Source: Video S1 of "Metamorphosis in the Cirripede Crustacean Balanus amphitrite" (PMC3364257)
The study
The authors film laboratory-reared larvae of the acorn barnacle Balanus amphitrite at room temperature, following individuals from the settled cyprid (the last, non-feeding larval stage) to the juvenile barnacle, to make a timeline of visible changes divided into six phases.

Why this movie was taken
It shows the start of the timeline, a cyprid that has recently fixed itself with cement, in a Petri dish filled with small stones. Stones were put in some dishes so that cyprids would settle in different orientations. It is an untreated animal in filtered seawater, filmed in colour by video microscopy with no fluorescent marker. Single panel after an opening title card. No clock or scale bar is seen in the frames supplied, and the frame interval and playback speed are not stated. Neither the cyprid nor the blurred yellow-brown object at right is labelled; the paper does not identify the latter.

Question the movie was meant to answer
What does a recently cemented cyprid look like, and what movements, if any, do its body and appendages make?

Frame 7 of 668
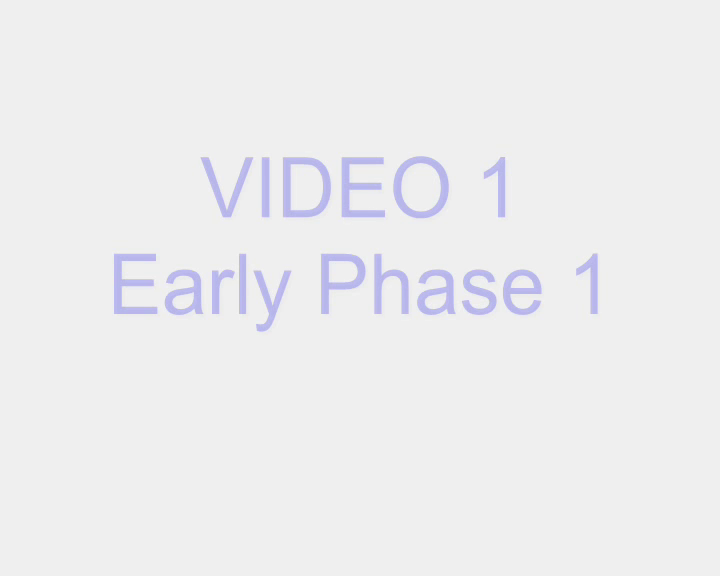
The cyprid of *Balanus amphitrite* is a larva built to find a site and commit to it. From other work, a two-valved carapace encloses its body, paired antennules at the head end carry adhesive discs for walking over and testing surfaces, and six pairs of thoracic limbs drive swimming. It has paired compound eyes and a simple naupliar eye, and because it does not feed, it lives on lipid and protein reserves laid down earlier, including oil cells in the front of the body. When it accepts a site, paired cement glands discharge through ducts in the antennules, and the cement hardens around the discs, turning reversible attachment into permanent anchorage. Metamorphosis then rebuilds the body: the carapace is shed, the compound eyes are lost, and the swimming limbs are replaced by the feeding cirri of the juvenile.

The movie asks what a newly cemented animal looks like and whether its body, antennules or thoracic limbs still move once walking and swimming away are no longer possible. Only the title card is visible here, and it assigns the animal to early Phase 1, soon after cementing. The cyprid has not appeared, so its posture, attachment and activity cannot yet be judged.

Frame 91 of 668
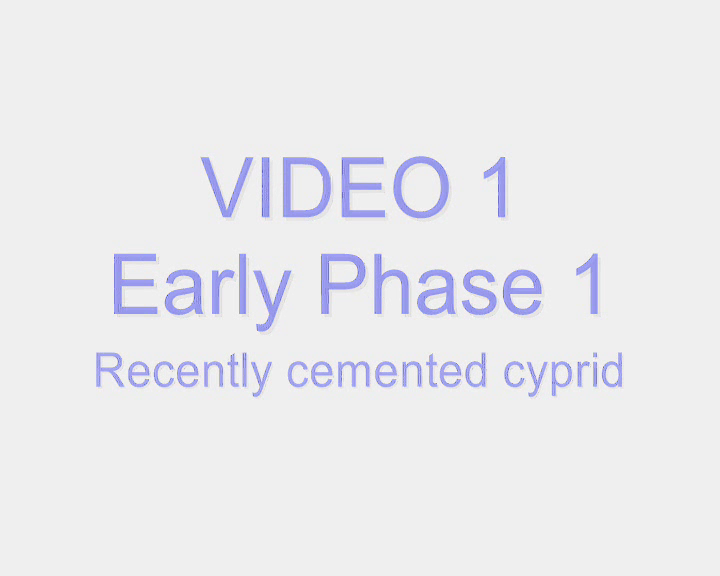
The cyprid has still not appeared, so this interval shows nothing of its behaviour; the title card only adds that the animal is a "recently cemented cyprid". That wording places it after the irreversible step, with cement already released around the antennular discs, but before any visible remodelling is claimed, so it should still have its larval carapace, compound eyes and swimming limbs.

Being cemented need not mean being still. The cement fixes only the tips of the antennules, while the muscles of the antennules, trunk and thoracic limbs are probably still intact this early. The body could therefore still swing or tug on its anchored antennules, and the limbs could still beat inside or beyond the carapace. When the animal appears, the useful test is whether the attachment point stays fixed while the rest moves.

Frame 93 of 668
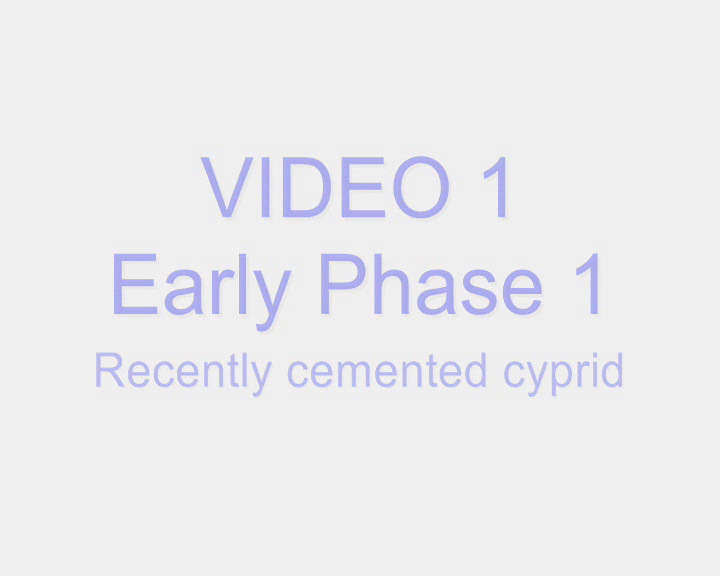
The cyprid is still out of view, so this interval adds nothing about its posture, attachment or movement; only the title lettering fades, which is an editing transition and not a biological change. The stage assigned to the animal, recently cemented and in early Phase 1, therefore still rests on the caption alone, and the proposal that its body and limbs can move about a fixed antennular anchor remains untested.

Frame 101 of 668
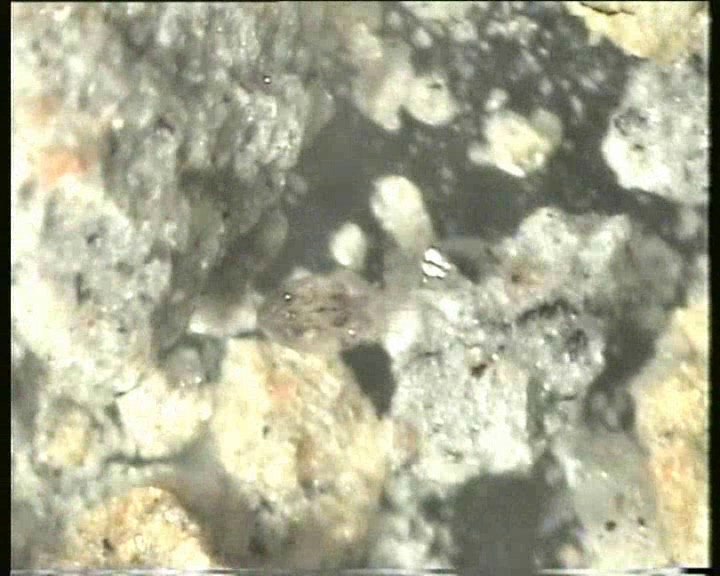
The cyprid is now in its settlement setting, a bed of small stones whose crevices and tilted faces let larvae fix at different angles. The most likely candidate is the translucent, brownish, spindle-shaped body lodged in a gap between stones near the centre. Its tapered outline and streaked surface would suit a carapace seen from the side or above. The tiny spot near one end has a bright centre and a dark rim, so it is more likely a glint, a bubble or a refractile droplet than a compound eye. This identification is tentative, because a mineral grain could look similar and neither antennules nor limbs can be made out.

In other work, barnacle cyprids often prefer pits and grooves, where contact with the surface is greater and dislodgement less likely. That may explain a position like this, although the stones here also limit the choice of sites. This is the first live view, so it cannot show whether the animal moves, and its cement attachment is not visible.

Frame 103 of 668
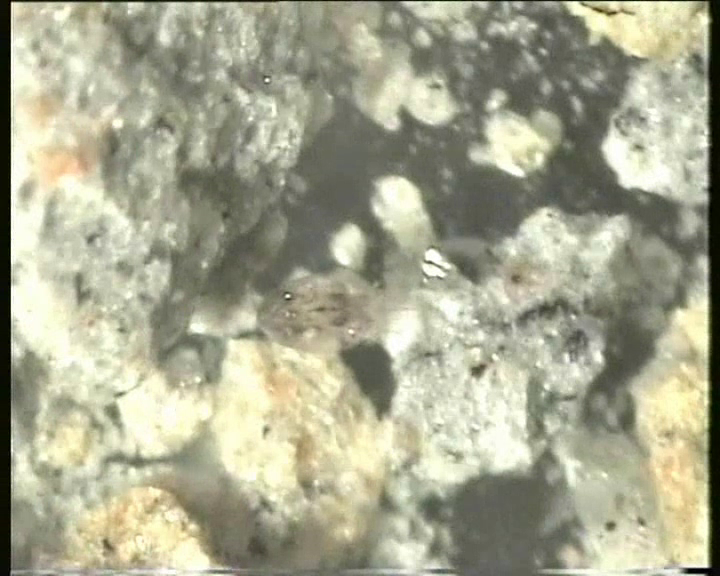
The probable cyprid holds still between these two frames. Its outline, its internal streaks and its contacts with the neighbouring stones all keep their places, with no swing of the trunk and no limb extended beyond the carapace. Only two frames separate the views, so this stillness says little: a cyprid anchored by cement could simply be between movements, and a mineral grain would look just as quiet.

The diffuse darker patch toward the end away from the bright-centred spot could be pigment or gut seen through the carapace, but it is too indistinct to give the head-to-tail direction. The body's identity therefore remains tentative, and movement relative to the stones would be the strongest evidence for it.

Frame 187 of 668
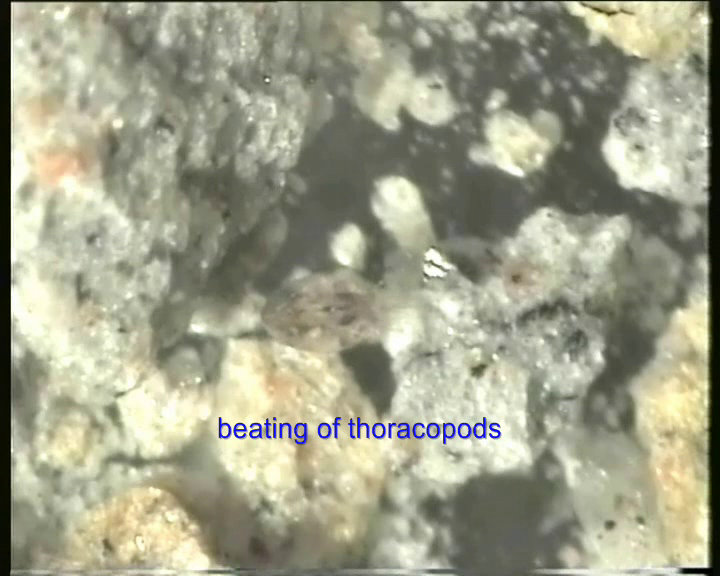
The cemented cyprid is still active: its body jerks while the stones around it stay put. It lies still until about frame 117, then starts to move at 119. Its outline and streaks stay smeared until about 157, with the largest displacements at about 147 to 151, and sharpen again by about 165 to 171 in nearly the same place, the streaks slightly rearranged. A second, much briefer jerk follows at 177 to 179, and the body is still again by 183. That movement makes a mineral grain unlikely and greatly strengthens the earlier identification. Compression may exaggerate the blur, but the stones beside it stay sharp. The small bright-centred spot fades as the body moves, which fits a surface glint better than a pigmented eye.

The caption names the action as beating of the thoracopods, the swimming limbs, though no single limb can be resolved here. Their muscles and nerve circuits probably still work this early, so strokes that would drive swimming in a free larva instead shake a tethered body. Its return to nearly the same position fits a cement anchor, but the surrounding stones could also confine it. Whether the beating serves a purpose, such as moving water through the carapace, or is leftover swimming activity cannot be told.

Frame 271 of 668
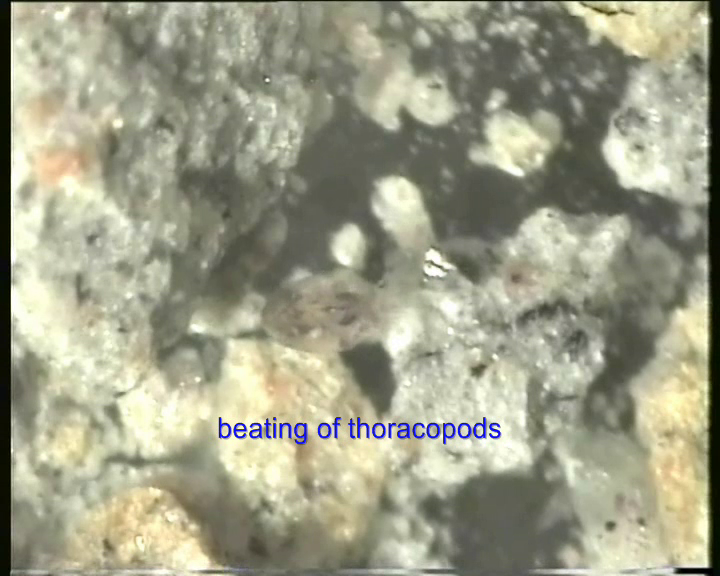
The cemented cyprid keeps jerking in place, so the earlier movement was not a single escape attempt but part of continuing, intermittent activity. About six short bursts can be made out, at roughly frames 199 to 201, 211 to 213, 217 to 219, 237 to 243, 251 to 257 and 267 to 271, with near stillness between most of them. The upper margin sits higher at about 205, 229 and 257 and lower at 215 and 271, alternately covering and exposing a pale grain behind it while the stones stay still. The dark internal streaks shift with the outline, so most of what is visible is the whole body tilting. No thoracopod can be resolved.

Repeated limb strokes, as the caption says, probably push against the water and tilt the tethered body, with recoil from the antennules or contact with the stones bringing it back. The uneven spacing looks more like bouts with rests than like a steady swimming rhythm, though single strokes inside a bout could be missed. These small excursions without net travel are what a cemented animal should show, though wedging between stones could limit it too, and no fixed pivot can be identified. No remodelling is visible, consistent with early Phase 1.

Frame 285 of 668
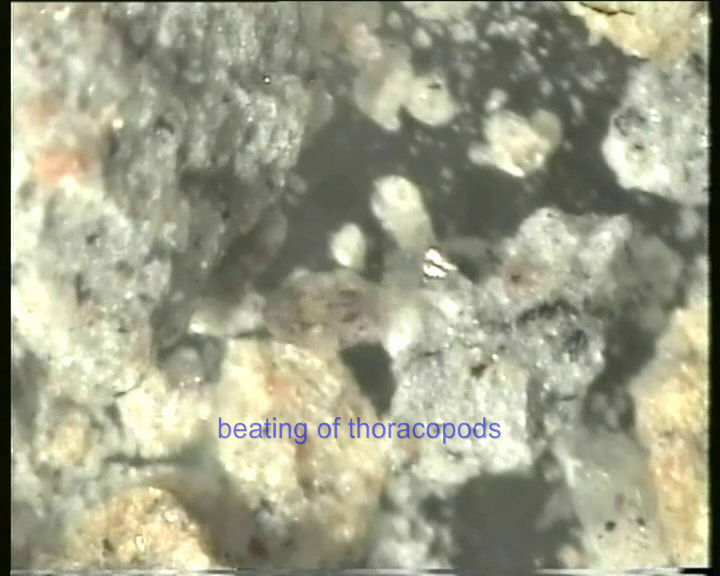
The cyprid makes two more of its short jerks, with a rest of several frames between them, so the intermittent pattern continues. The dark streaks in mid-body smear at about frame 273, sharpen again by 277 and stay crisp to 281, then smear at 283 and only partly recover by 285. The carapace outline moves with them: its upper margin drops at 273 and again at 283, exposing most of the pale grain behind it, and rises back over the grain by 285, while the stones stay sharp.

Outline and interior change together and by similar amounts, so these are again small movements of the whole body. Thoracopods beating within the carapace could produce them by shaking the tethered animal, as the caption implies, but no motion separate from the body's own can be made out inside it, and no limb is resolved. The fading caption does not mean the beating has ended.

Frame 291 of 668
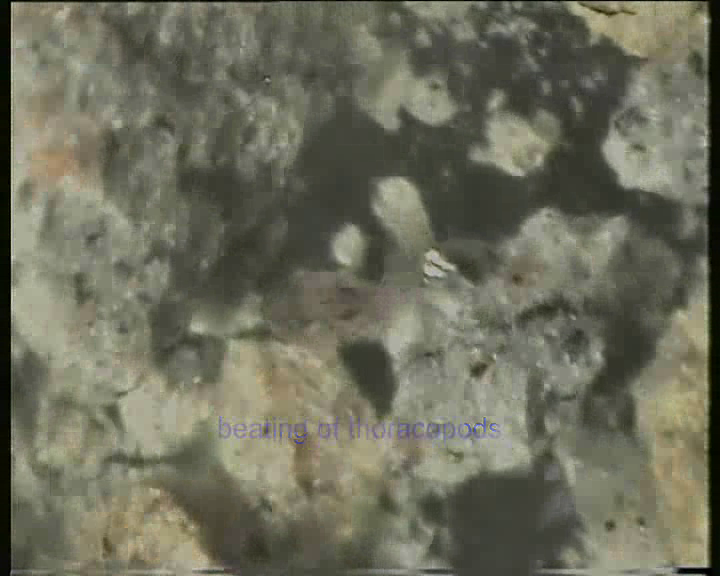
The cyprid shows no new movement that can be trusted here. Its body stays lodged between the same stones and its dark mid-body streaks keep roughly their places through frame 287. From about 287 the whole scene dims and then loses detail, stones included, so the animal's fading outline is an editing transition and not a change in its tissues or a halt in its beating.

The last jerk came only a few frames before this dimming, so the shot ends on an animal that was still active. What the sequence has supported so far is a larva that moves repeatedly yet gains no ground, as expected if its thoracic muscles still work while cement holds its antennules. The anchor itself has not been seen.

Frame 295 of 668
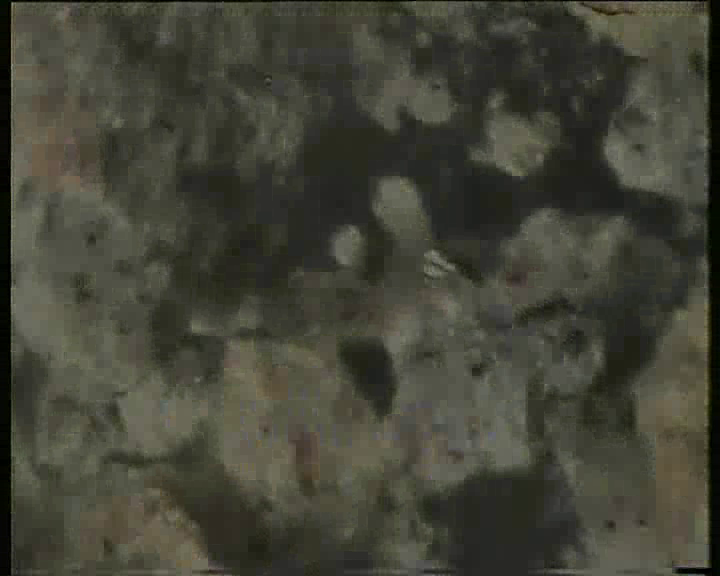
The cyprid shows no change that can be read as behaviour or development over this interval. Its streaked body sinks into the same dimming as the stones around it, and its internal detail is lost as the shot fades, so the disappearance does not mean that its tissues have changed or that its thoracopods have stopped. What remains of its outline still lies in the same gap between the stones, with no sign that it has shifted or come free.

The shot therefore closes with the earlier reading intact: probably a cemented larva that still has working muscles, moving repeatedly without leaving its site. The antennular anchor and individual limbs have not been resolved. A clearer view of the animal would be needed to tell whether cement or the surrounding stones hold it, and which appendages are moving.

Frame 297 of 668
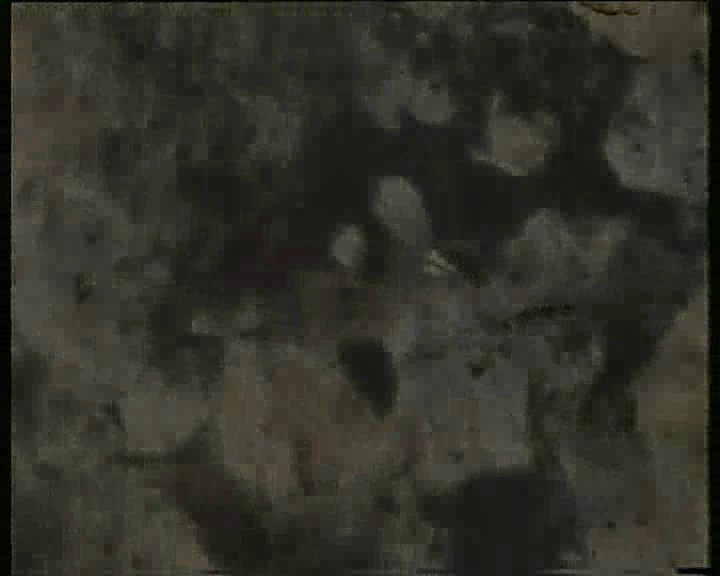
The cyprid shows no behaviour or development that can be read here. Its tissues and the surrounding stones darken together and lose their fine detail as the shot continues to fade, so the loss of its streaks and outline says nothing about whether its thoracopods are still beating. The stones keep their places, and nothing suggests that the animal has left its gap, although its body is now too faint to rule out a small tilt.

The evidence for working muscles in a cemented larva therefore still rests on the earlier jerks and rocking against sharp stones. Those movements show that settling had not made the animal inert, but they do not separate limb strokes from contractions of the trunk or antennules, and they do not reveal the cement anchor.

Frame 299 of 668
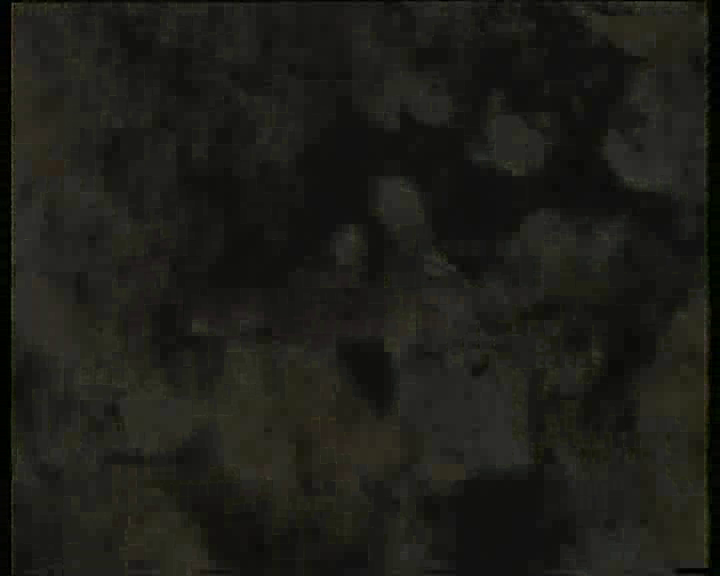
The cyprid shows no readable change over these two frames. The shot is almost black, and the animal can no longer be told apart from the stones around it, which dim with it and keep their places. The patchy tints and blocks in the brightened view are compression in a dark image, so they should not be read as pigment shifting or tissue reorganising inside the carapace.

Neither continued thoracopod beating nor a pause can be inferred here. The evidence remains the earlier jerks and rocking against sharp stones, which suggest that nerve and muscle still work after settlement. The open questions also remain: which appendages drive the movement, and whether cement or the crevice holds the animal in place.

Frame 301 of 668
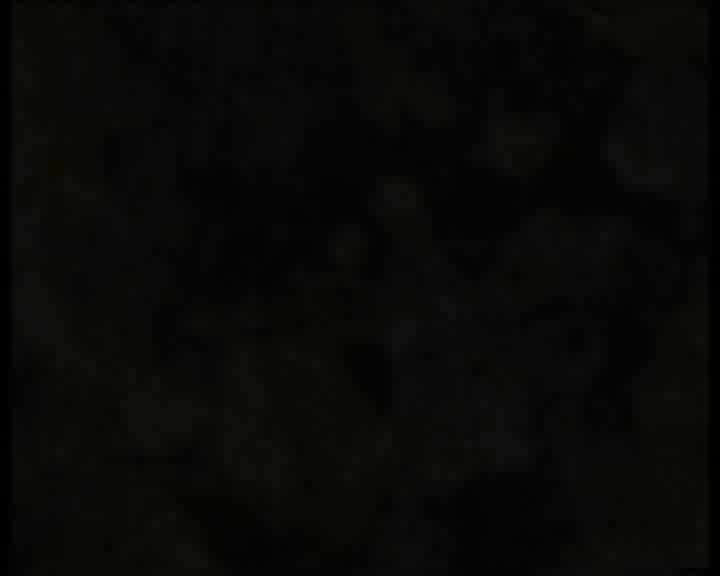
The cyprid gives no readable sign of behaviour or development here, because the shot has faded almost to black and its body can no longer be separated from the stones. The larger stones and the gaps between them keep their places, but the coarse patches left in the dark image are too crude to show a tilt of the carapace or a stroke of the limbs. This is the end of a shot, so it marks neither a pause in the animal's activity nor a step in metamorphosis.

The biological reading is unchanged: the earlier rocking suggests that nerve and muscle still work in a larva said to be cemented. Which appendages drive that movement, and whether cement or the crevice limits it, remains open.

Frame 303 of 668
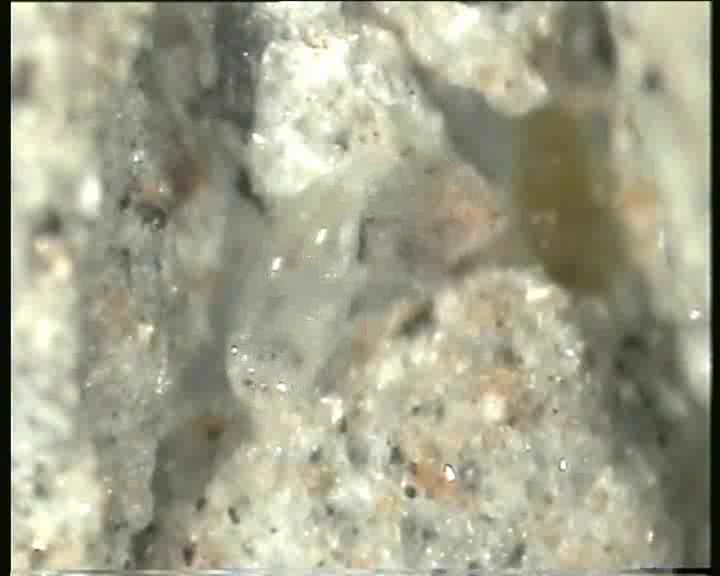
A fresh shot shows a different arrangement of stones, so nothing that differs from the last view can be read as the animal moving or developing. The cyprid is probably the translucent, elongated body lying in the central gap between a pale stone and a larger rounded one, its smooth, blunt lower end standing out against grainy rock. Tiny round, refractile spots cluster in that end. They could be oil cells, which in barnacle cyprids lie toward the front of the body, but bubbles or surface glints would look alike, so head and tail stay unassigned. No compound eye, antennule or limb can be made out, and a clear mineral grain is not excluded.

The blurred yellow-brown body nearby is out of focus and unidentified; another larva or debris is possible. Whether this is the earlier animal is unknown, and movement against these stones is again the test.

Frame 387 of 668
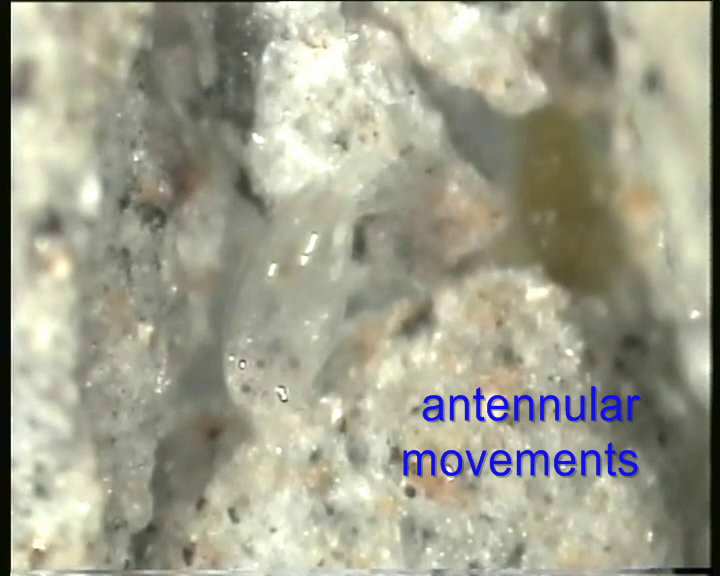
The cyprid swings out from its stones and then comes back, as a larva would if it were flexing on tethered antennules. Its body barely moves up to about frame 319. From 321 it tilts away from the pale and pinkish stones, its upper end farthest, and reaches its greatest excursion at about 335. By 345 it has mostly returned, and by 359 it is back near its starting pose, where it stays almost still through 387. The stones do not move, so this is clearly an animal and not the clear mineral grain I left open.

The caption names antennular movements. Between about 327 and 339, while the body is swung out, thin, straight, pale strands cross the gap between its upper flank and the stones. They could be antennules drawn out as the body pulls away, but setae of the thoracic limbs would look alike, and no joints or attachment discs can be resolved. Returning to the same place fits a flexible anchor without showing which end it holds. Some refractile spots at the blunt end fade at full tilt and come back rearranged, so at least part of them are glints; whether any are oil cells is unsettled.

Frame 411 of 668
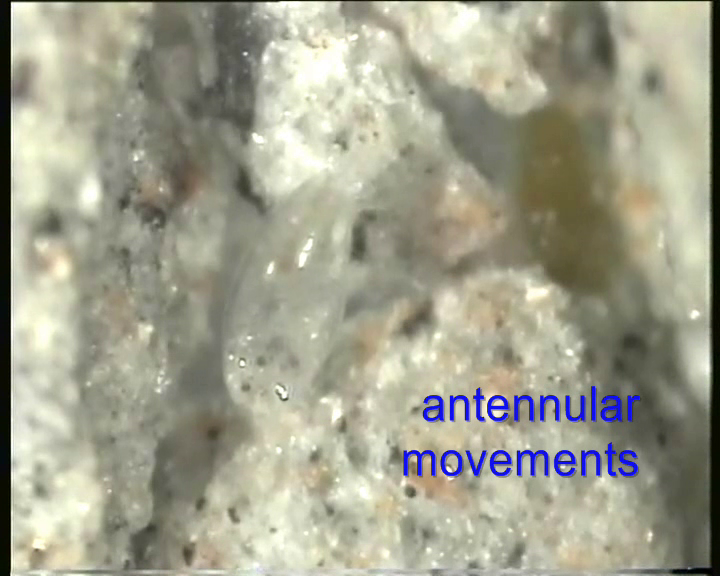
The cyprid is mostly resting between movements, holding the pose it returned to after its swing. Its outline, the refractile spots at its blunt end and its contacts with the stones all keep their places. The only lasting difference is slight: the glints on its carapace change shape by about frame 399 and stay changed, and the dark gap beside its upper flank opens a little. A small roll or tilt of the upper body would explain both, because a curved, shiny carapace shifts its reflections with very little rotation, but a small change in surface water could also alter the glints.

Together with the earlier swing, this suggests intermittent activity, with larger excursions separated by near stillness. Low muscle tone or elastic recoil in the antennules could hold the body here, although the crevice could support it too. The caption still names antennular movements, but no antennule can be seen flexing in this interval.

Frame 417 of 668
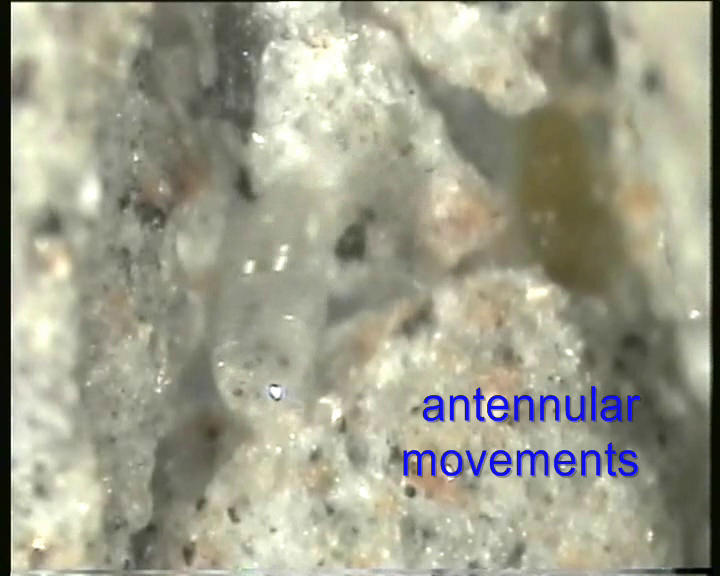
The cyprid ends its rest with another swing, away from the pinkish stone, along much the same path as before, so this looks like a repeated tug on a tether. Its upper end shifts most within a frame or two at about 412, uncovering the dark patch beside it. The body swings slightly farther by 415 and starts back at about 416. The stones pass through the jump unchanged, with no sign of a cut, so the abrupt start probably belongs to the animal: a sudden contraction followed by slower relaxation or elastic recoil would fit.

The blunt end moves least, so the body pivots near it, and its changing spots and glints suggest some roll as well. Antennular muscles could swing the trunk like this about cemented discs, as the caption implies, but trunk or limb muscles could contribute. Attachment near the blunt end is therefore possible, though that end may simply rest against stone. No antennule is resolved.

